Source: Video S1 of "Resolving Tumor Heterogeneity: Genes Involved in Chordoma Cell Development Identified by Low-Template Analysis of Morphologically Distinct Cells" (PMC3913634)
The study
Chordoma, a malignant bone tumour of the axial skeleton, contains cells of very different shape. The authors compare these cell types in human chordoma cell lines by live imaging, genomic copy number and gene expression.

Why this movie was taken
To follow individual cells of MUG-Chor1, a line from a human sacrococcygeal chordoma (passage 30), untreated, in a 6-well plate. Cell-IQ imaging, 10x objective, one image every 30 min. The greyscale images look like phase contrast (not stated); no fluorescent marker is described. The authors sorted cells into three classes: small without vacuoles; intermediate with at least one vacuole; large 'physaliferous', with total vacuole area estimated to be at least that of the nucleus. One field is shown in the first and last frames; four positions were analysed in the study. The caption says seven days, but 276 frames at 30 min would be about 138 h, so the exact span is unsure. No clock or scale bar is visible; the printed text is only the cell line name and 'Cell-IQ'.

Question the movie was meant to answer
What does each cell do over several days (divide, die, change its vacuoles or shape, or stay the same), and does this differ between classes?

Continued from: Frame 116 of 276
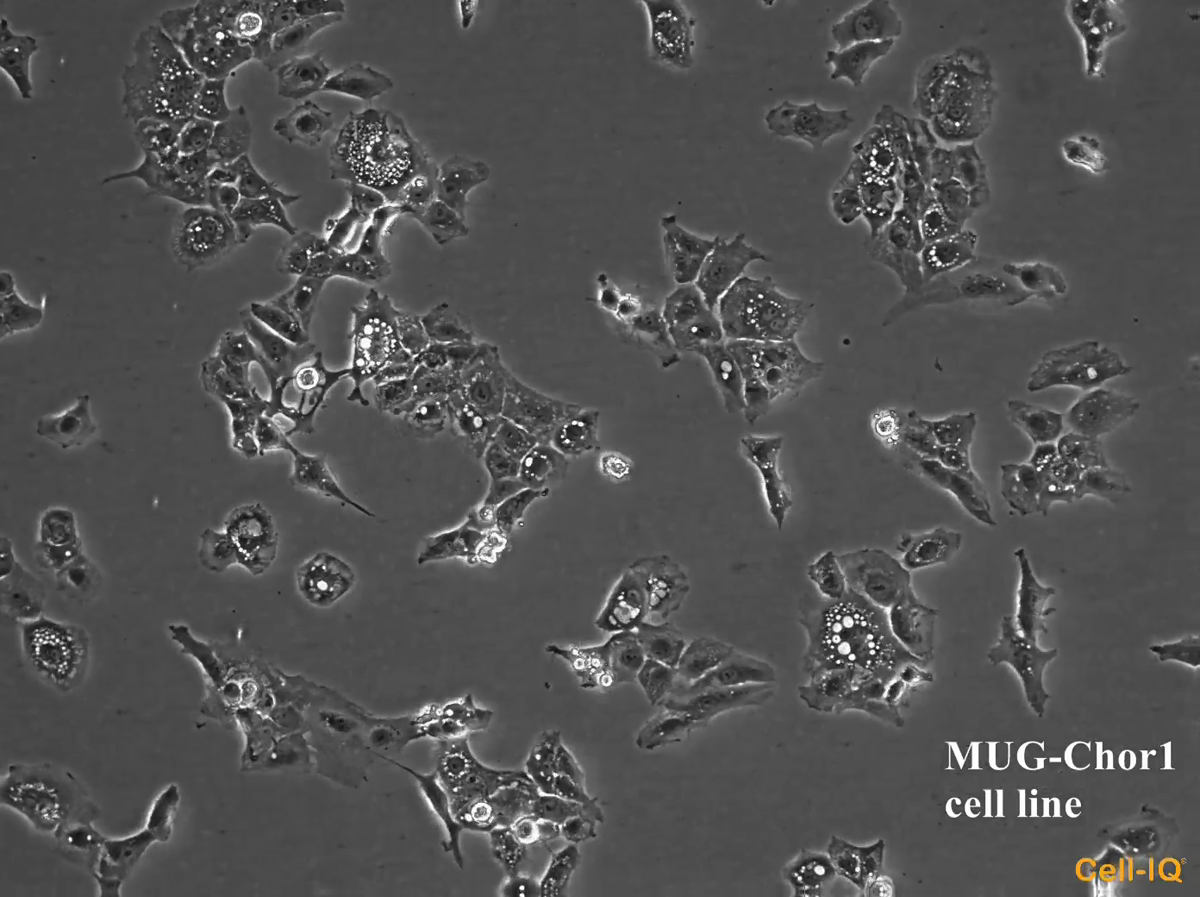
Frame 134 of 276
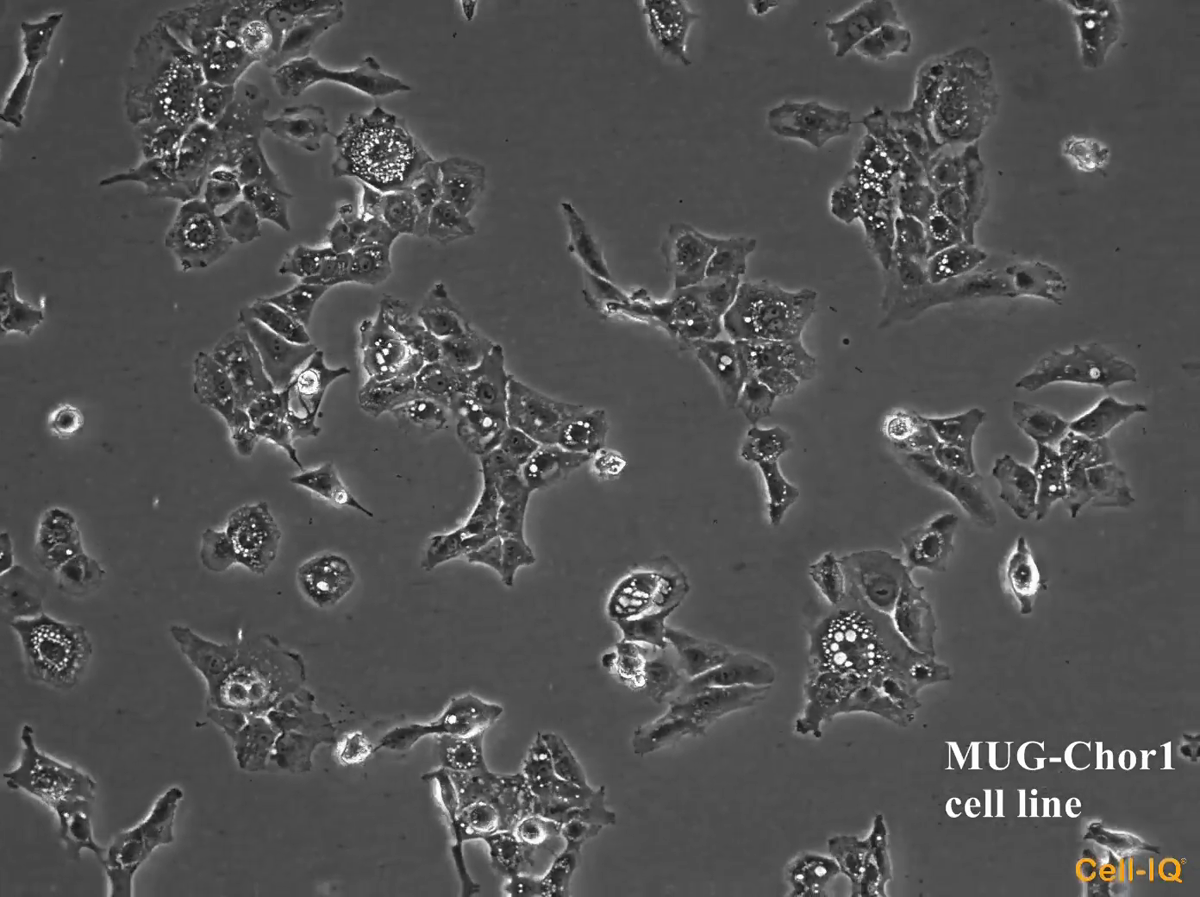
The annotated "proliferating large physaliferous cell", at the left end of the central chain, now goes through a mitosis-like cycle, so a large vacuole load does not prevent it. It draws in within about 1.5 hours, stays a refractile ball for roughly 3.5 hours, then becomes irregularly lobed and, half an hour later, two lobes joined at a waist, as anaphase and actomyosin-driven cytokinesis would produce. Within about 2 more hours it flattens among its neighbours, with far fewer and larger inclusions than before, probably through vacuole fusion or loss during rounding. The lobes soon share one outline, so it is not yet clear whether cytokinesis was completed.

The lobed cell at the lower tip of the chain shows two clear lobes, then respreads within about 4 hours, and the tip shows extra cell borders; this favours division over the blebbing death considered earlier.

In the lower central cluster, the cell area holding refractile bodies contracts and becomes a blebbed mass again, so any recovery was at best temporary and death is again likely. A flat cell bridging two lower-left islands retracts within half an hour, breaking that link; the refractile body left in the gap is probably dying.

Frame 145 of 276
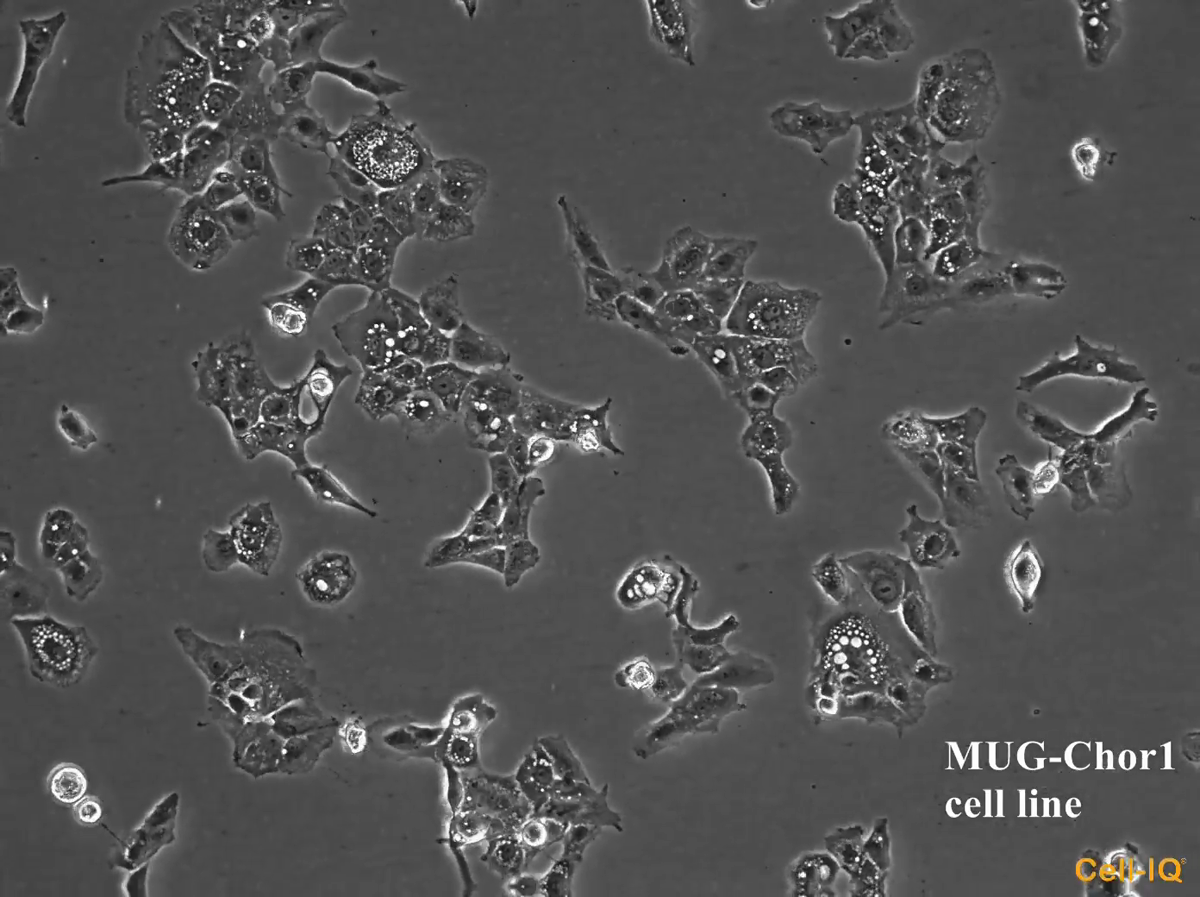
Rounding now spreads through several neighbourhoods, and how long it lasts again separates the cells. A small cell below the vacuolated disc-shaped cell at lower centre gives the clearest division: it becomes a ball within an hour, shows two touching lobes about 3 hours in, then two dark, spreading bodies with narrow, sinuous extensions. In the central chain, a cell draws into a ball about 2 hours in and has flattened again some 2.5 hours later; its course fits mitosis, although no furrow is resolved.

A second chain cell, near the right tip, rounds later and remains round. Another, bridging the upper-left islands, has been round for about 3.5 hours and is now lobed and granular, so late division or death remains open. At lower left, a small cell rounds first and its larger, granular neighbour follows; the two unequal balls are therefore separate cells losing adhesion, not daughters.

The annotated physaliferous cell that respread now shows two nuclear regions with a line of large inclusions between them. Nuclear division therefore probably succeeded, but without a visible border these could be two daughters or one binucleate cell.

An isolated round cell at the left respreads, again showing rounding is reversible. The right-hand physaliferous cell stays spread and vacuolated, retracting only a lower margin.

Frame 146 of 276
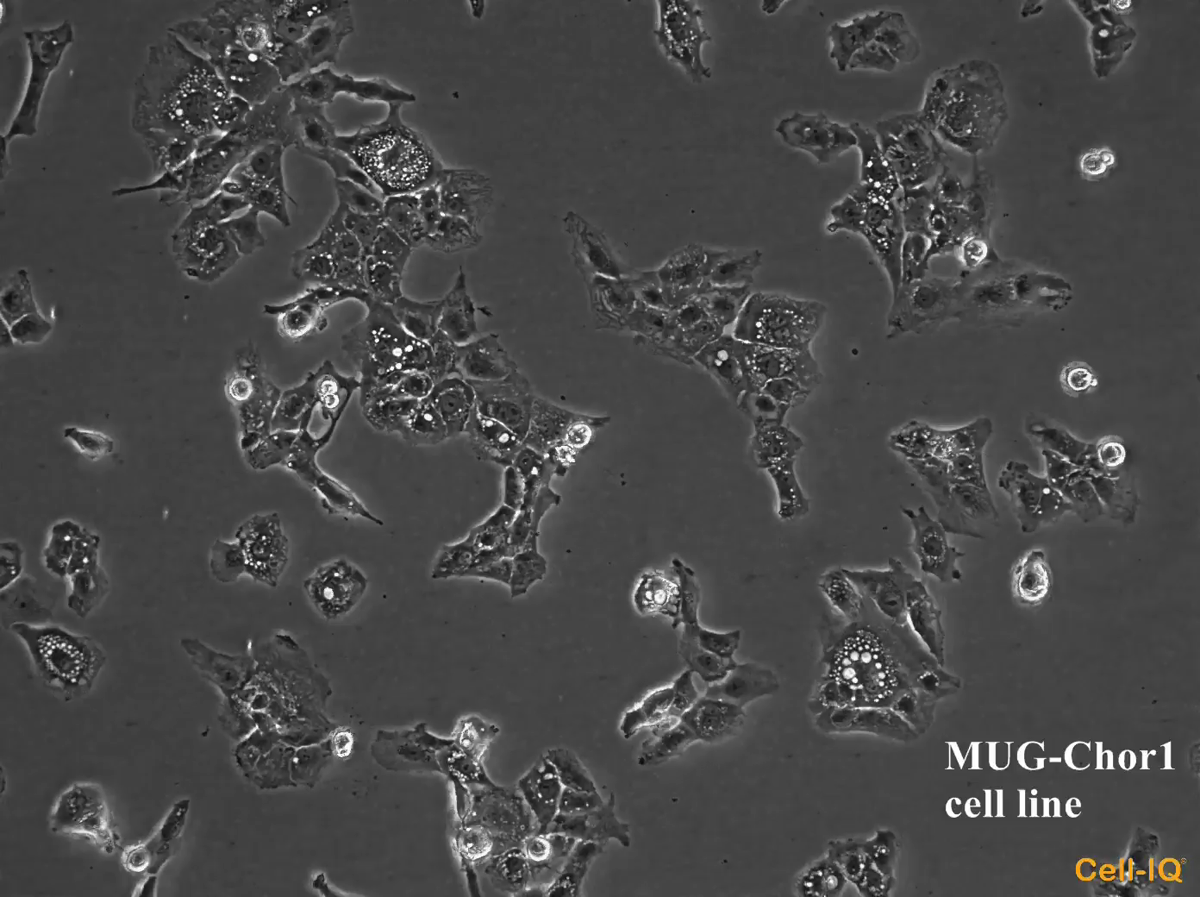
Cells across the whole field change shape, neighbours and position together, far more than in earlier half-hour steps. In ordinary stretches of this culture a change this large takes about 4 to 6 hours, and this image is dim like the very first one, so the recording was probably stopped and restarted, perhaps for a medium change. That would explain only a small part of the caption's seven days. A rapid response to handling is less likely; either way this step cannot time rounding or migration.

The round cell beside the hole in the left island, already round for about two days, is replaced by two touching balls of similar size. After so long a rounding, fragmentation of a dying cell is at least as likely as late cytokinesis. At lower left, the larger of the two unequal balls has respread as a flat, granular cell, so its rounding was reversible. New round cells appear in the left and upper-right islands, and the arched cell at right is gone from its place, with a round cell now nearby.

The densest physaliferous cells still hold their vacuoles, and the right-hand one keeps its perinuclear ring. The vacuolated disc-shaped cell at lower centre draws in without losing its inclusions.

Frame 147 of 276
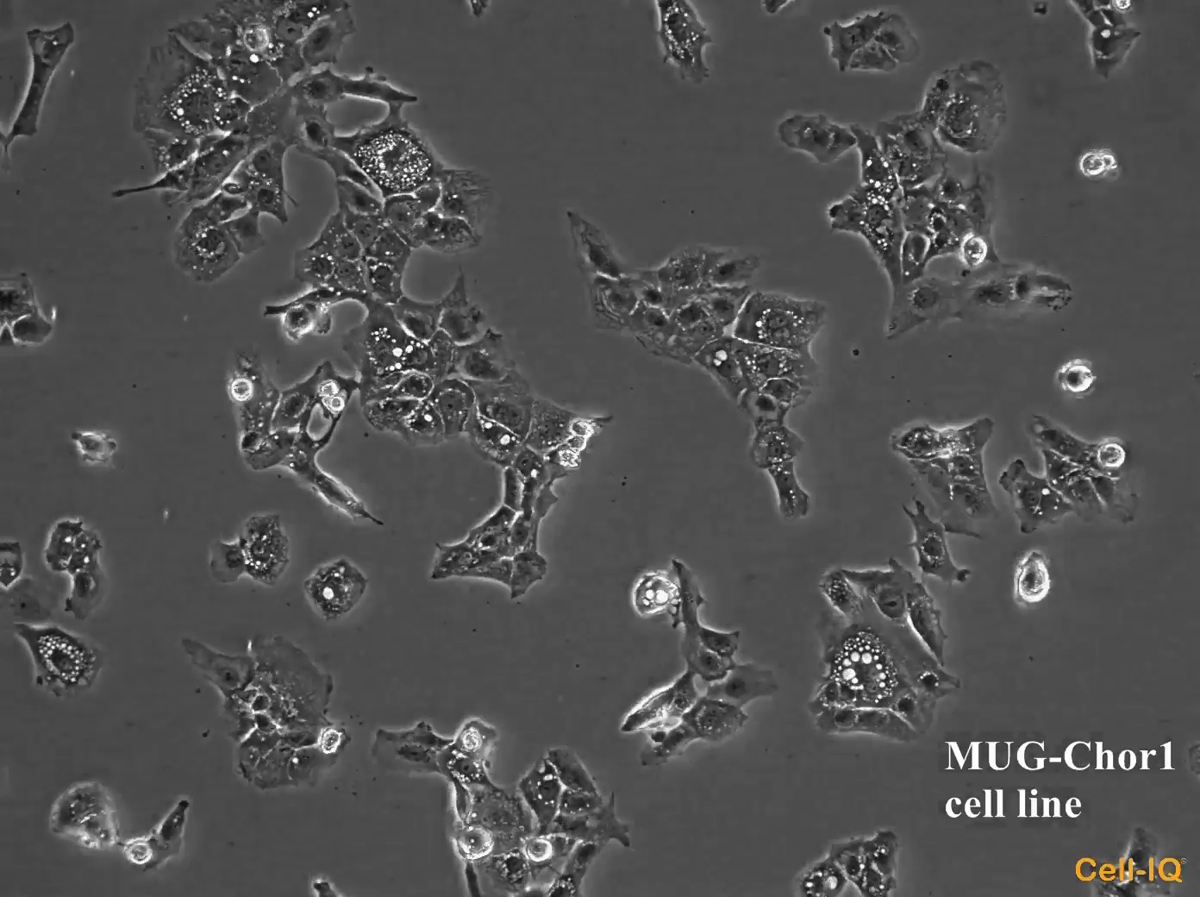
The cells return to small half-hour changes and keep their positions, so the abrupt shift before this was not the start of a sustained response; that favours an unrecorded gap.

The fastest remodelling is at the right tip of the central chain, where a round cell becomes a narrower body of two or more bright-edged lobes. An actomyosin ring cleaving it into daughters would do this quickly, but the lobes are irregular and lie against an already blebbed mass, so apoptotic blebbing is equally possible. The two balls beside the hole in the left island remain paired and similar in size; neither spreads, so they do not yet behave like recovering daughters.

The vacuolated disc-shaped cell at lower centre draws in further, with its large vacuoles intact and prominent, so its cortex and adhesions change without vacuole loss. A small isolated cell at far left also loses its elongated shape and compacts, probably through weakened adhesion. The large physaliferous cells remain spread and unchanged.

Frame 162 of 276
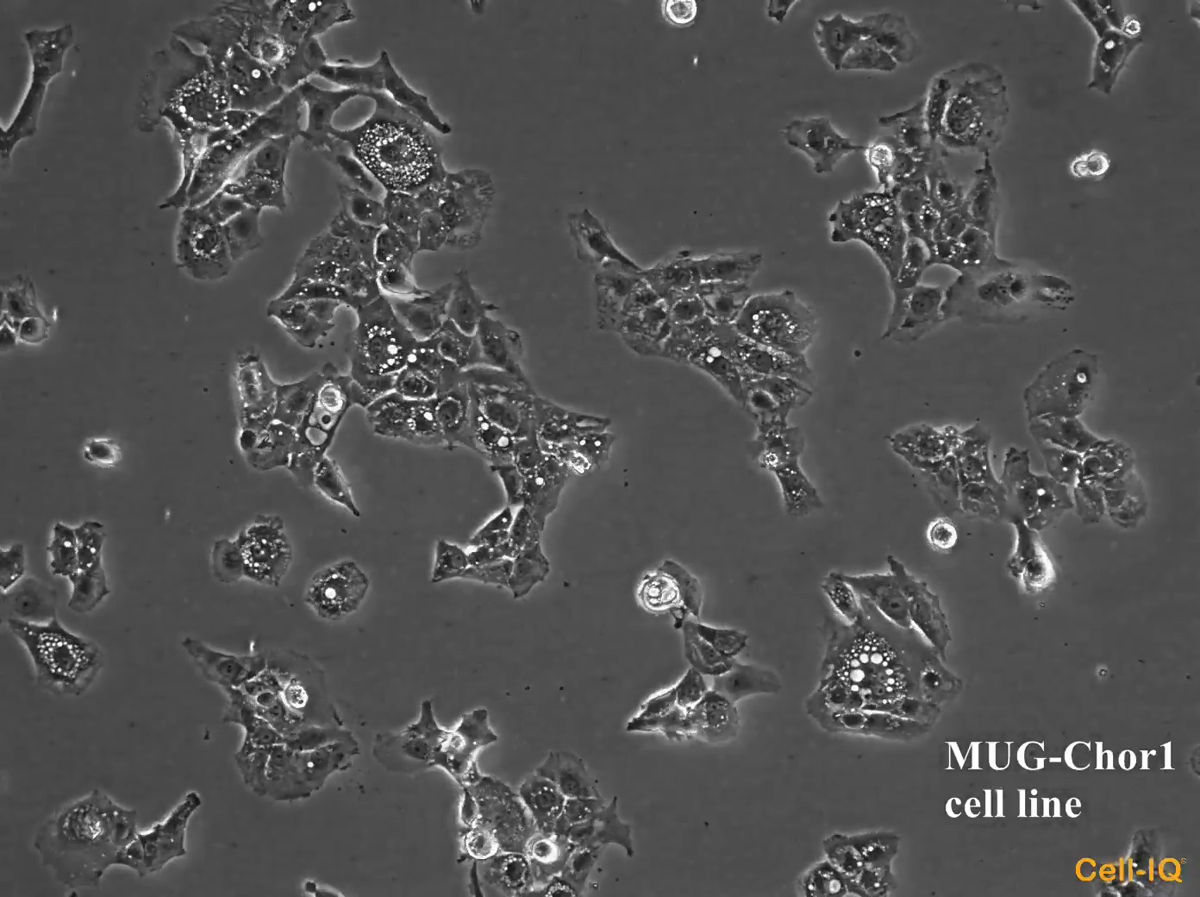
Many rounded cells now rebuild their adhesions, several after visible cleavage, while the most vacuolated spread cells keep their vacuoles. In the upper-right island a ball stays round for at least 3 hours, pinches into two touching lobes, lengthens and flattens within about 2 hours, clear cytokinesis. Round cells at the left and right islands respread within about 2.5 hours, and the small ball at lower left follows by about 4 hours. At the right tip of the central chain, the lobed part flattens while a blebbed remnant persists, so respreading and death probably occurred side by side.

In the chain, the two nuclear regions of the annotated physaliferous cell draw apart, each keeping its own group of inclusions; this favours two daughters, although the border between them is still faint.

Of the two balls beside the hole, one shrinks away to a small dark body and the other stays refractile, so they behave like fragments of a dying cell and not like daughters.

Other cells enter rounding late: the inclusion-bearing spindle at the top edge, a cell at the upper-right island's margin, and a spindly cell left of the right-hand islands. The vacuolated disc-shaped cell stays round for the whole 7.5 hours without dividing, suggesting arrest or persistent adhesion loss.

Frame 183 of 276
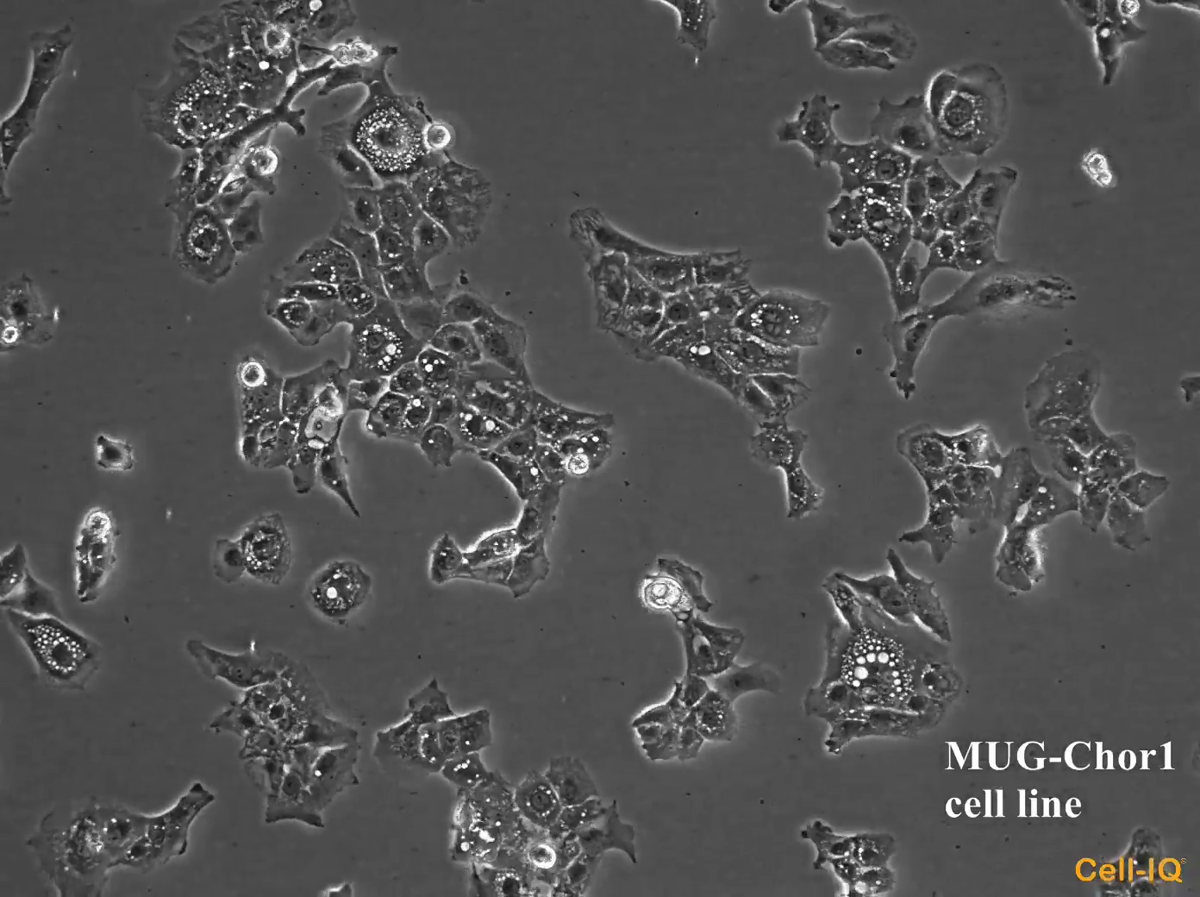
The annotated physaliferous cell now has two separate successors: its two nuclear regions lie in cells with a visible border between them, the better evidence so far that a heavily vacuolated cell can divide. They inherited unequal shares. The larger carries a growing ring of inclusions around its nucleus, so it is rebuilding the physaliferous state, while the other holds only a few.

Brief rounding is again productive elsewhere in the chain. At the narrow neck a cell rounds early and flattens within about 5.5 hours; another lower down becomes a ball, shows two touching lobes an hour later and respreads, with extra close borders appearing. The upper-right ball and the top-edge spindle also respread. The round cell between the right-hand islands reaches the nearer one and flattens there, so it was viable.

At far left, a small attached pair retracts and becomes a blebbed, granular mass beside a ball; dying and disorderly division both remain possible. A granular cell in the left island contracts into a ball that persists for at least 5 hours, and the vacuolated disc-shaped cell remains round, now about 18 hours, favouring arrest.

At upper left, the bridge beside the densest physaliferous cell thins to a strand and breaks, and a neighbour rounds up late. That cell and the right-hand one stay spread and vacuolated.

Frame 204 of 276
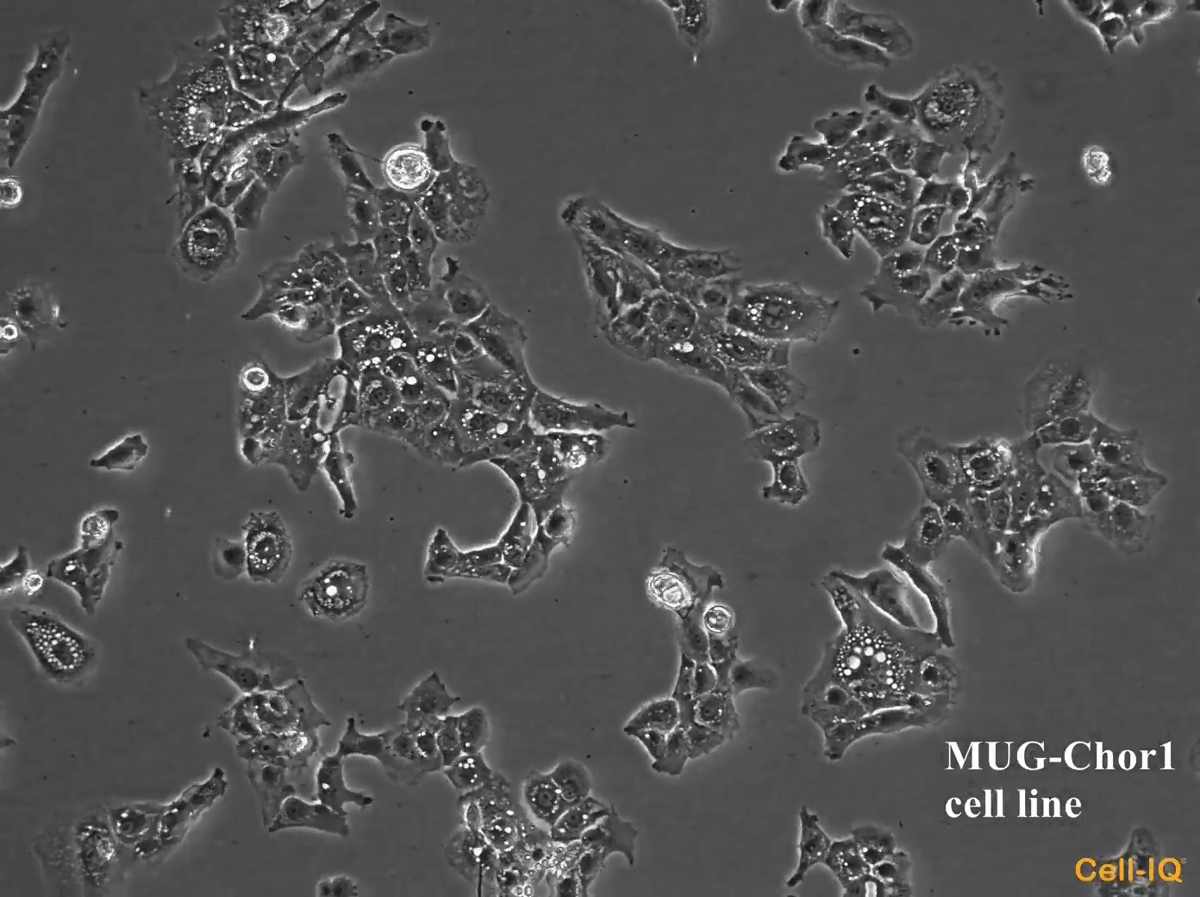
The densest physaliferous cell at upper left, spread and stable in every earlier note, now rounds up within about an hour, a strong sign that it too can enter mitosis. Its large refractile ball is still packed with inclusions at least 2 hours later, so it withdraws its adhesions without emptying its vacuoles. No daughters are visible yet; arrest or death remains possible.

Smaller cells appear to complete the cycle around it. The round neighbour beside it becomes two lobes, then flattens within about 5 hours of this interval. A spindly cell below the upper-right island rounds, pairs and respreads similarly fast. Several cells of that island then round almost together, become two-lobed within an hour or so and flatten, leaving more close borders.

The larger successor of the annotated physaliferous cell keeps adding inclusions around its nucleus, as expected if vacuoles are rebuilt after division.

The disc-shaped cell (about 28 hours) and the left-island ball (over 15 hours) remain round, so arrest or prolonged adhesion loss is likely. At far left, part of the blebbed pair respreads beside a ball, so at least one of those cells survives. The right-hand islands now join more broadly.

